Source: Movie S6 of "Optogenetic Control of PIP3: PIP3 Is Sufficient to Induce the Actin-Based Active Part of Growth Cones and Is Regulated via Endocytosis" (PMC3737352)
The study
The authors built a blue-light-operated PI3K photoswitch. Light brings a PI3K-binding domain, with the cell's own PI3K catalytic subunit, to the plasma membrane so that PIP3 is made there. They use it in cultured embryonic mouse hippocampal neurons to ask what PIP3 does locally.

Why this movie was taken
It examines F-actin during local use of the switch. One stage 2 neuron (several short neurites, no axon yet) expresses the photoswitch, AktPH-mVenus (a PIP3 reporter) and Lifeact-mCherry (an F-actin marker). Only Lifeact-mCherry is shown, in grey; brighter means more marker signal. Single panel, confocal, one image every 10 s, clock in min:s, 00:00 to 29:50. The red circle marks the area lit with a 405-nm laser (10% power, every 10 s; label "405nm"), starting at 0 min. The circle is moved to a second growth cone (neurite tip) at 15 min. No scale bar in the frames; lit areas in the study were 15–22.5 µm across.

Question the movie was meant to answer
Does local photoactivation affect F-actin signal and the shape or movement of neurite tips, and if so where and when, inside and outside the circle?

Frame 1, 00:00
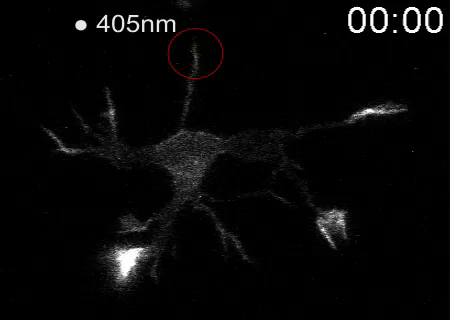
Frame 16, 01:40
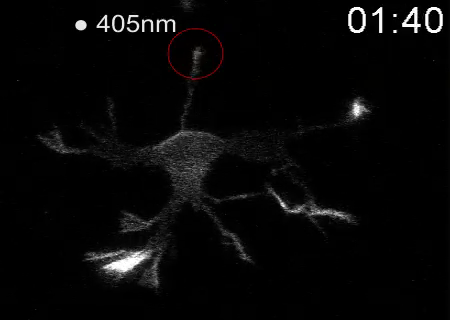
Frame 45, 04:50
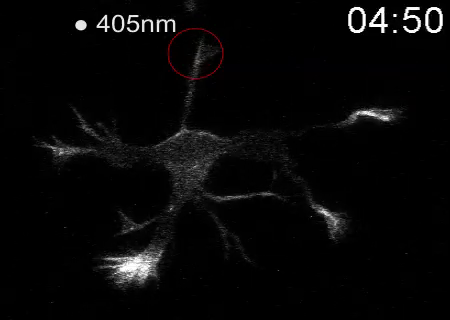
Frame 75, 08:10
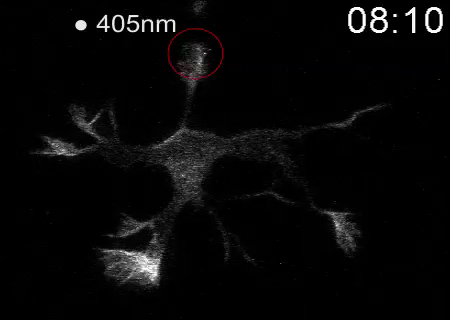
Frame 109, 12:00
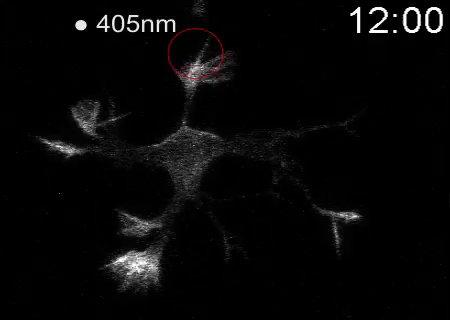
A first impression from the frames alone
The lit tip's first veil leaves the light toward the soma before a stable fan forms. Seen: the one-sided veil at 04:50-05:00 lies at the circle's edge by 05:50 and outside it as a backward-pointing arm at 06:40, and a new rounded fan fills the tip at 07:40. Known: ordinary actin waves mostly run outward, whereas retrograde flow moves actin backward. Inference: a patch of active membrane or an actin network started under light may move as a unit toward the soma. That would mean the place where PIP3 is made and the place where the structure acts separate within a minute or two.

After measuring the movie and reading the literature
Lit nerve tip's first veil slides backward
The first actin-rich flap on one light-stimulated nerve-cell tip slides back along the neurite and out of the light within about two minutes, but unlit tips of the same cell also send arms backward and the paper already shows such backward "waves" without light.

One tip of one cell, made active by light, grows a side veil that does not stay in the light. It starts inside the circle at frames 43-47, crosses the lower edge by 54, lies behind it at 55-62, points to the soma at 63 and folds onto the shaft at 64; a fan then refills the tip. Its kymograph streak runs soma-ward at about 19-22 px/min, roughly 4-9 um/min on an uncertain scale. Drift and repeated frames do not explain it.

The test that would settle the first reader's idea, PIP3 reporter and actin together, cannot be run: S6 shows only Lifeact. There is also no pre-light period and no myosin test. So whether an active PIP3 patch travels with this arm is unknown.

Two details narrow the claim. The tip withdraws by 23 px while the veil slides and then re-advances, so part of the departure is a tip moving past a fixed circle. And the later fan is not stable: arms slide back at about 10.0-11.3 and 11.7-13.2 min.

The test that could be run was the unlit tips. The lower-right arm swings from its tip to point at the soma by frames 18-24, before the lit tip does. Three of three unlit regions give retrograde tracks at the default threshold, eight against two anterograde. This meets the reader's named refutation in kind, though equal frequency is not shown.

Some measurements go the other way. At the strictest threshold only two of three unlit regions keep a retrograde track. Neurite 1 gives 1-3 tracks while lit and none in the 15 minutes after. In S5, three episodes follow light against one track before it. These fit light raising the activity of a quiet tip. Yet lit neurite 2 gives none on the side that could be measured. S7 shows a veil moving soma-ward on an unlit neurite before its light came on, and another leaving a lit shaft spot.

The source paper already has the behaviour: Fig. 3D,E shows PIP3- and F-actin-rich waves leaving growth cones toward the soma without light, Fig. 6B shows protrusions leaving the lit shaft, and PIP3 did not seem to set wave direction. Fig. 5F,G does not show this event, nor does Fig. 8.

My reading, about 80%: light switches on an ordinary active growth cone, and such growth cones send arms and waves rearward. The motion is seen; flow as driver and light as trigger are inferred. What is left as new is one lit-tip example.

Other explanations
1. A light-started PIP3-rich patch leaves the light as a unit, separating source from action. Decisive test (AktPH with Lifeact) cannot be run on S6. For: Fig. 3D, Fig. 6B and S7 show PIP3- or switch-rich waves that travel; neurite 1 stops showing retrograde tracks once the light moves. Against as light-specific: unlit arms do the same. About 14%.
2. Tip withdrawal past a fixed circle. For: the tip retracts 23 px at once. Against: the arm goes on soma-ward to about 35 px after 6 min while the tip re-advances. A real contributor; about 4% as sole cause.
3. Separate new protrusion on the shaft. Against: frame-to-frame continuity. About 1%.
4. Drift or repeated frames. Against: checks. Under 1%.

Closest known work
Nearest: PMC3737352 (source, opened): same cells and switch; retrograde waves from growth cones without light, and lamellipodia leaving a lit shaft spot. Left as new: only that a continuously lit tip also does it, in one neurite here.
PMC5741660 (opened, passages): hippocampal actin waves, mainly anterograde, 2-3 um/min, with myosin-dependent growth cone retraction. Differs in direction, no light.
PMC2910478 (opened, passages): lateral filopodia of migrating cells move rearward and merge; lateral motion did not appear to need myosin II. Not neurons.
PMC3281045 (listing only, not opened): retrograde actin flow in growth cones.

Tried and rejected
Right-band centroid: too smeared by the fan to follow the arm. Lit-versus-unlit rate: not decided. The tracker misses the 11.7-13.2 min arm at the default threshold, lit neurite 2 has one side spoiled by the label, regions differ in size and duration, and two upper-left axes overlap. Counts are minima. A check stopped LR and UL at 24:50 because kymographs jump at 25:00. S5's pre-light track (-5.0 to -3.8 min) was not checked by eye and may come from static structure. Some S5 and S7 tracks overlap and were merged by time.

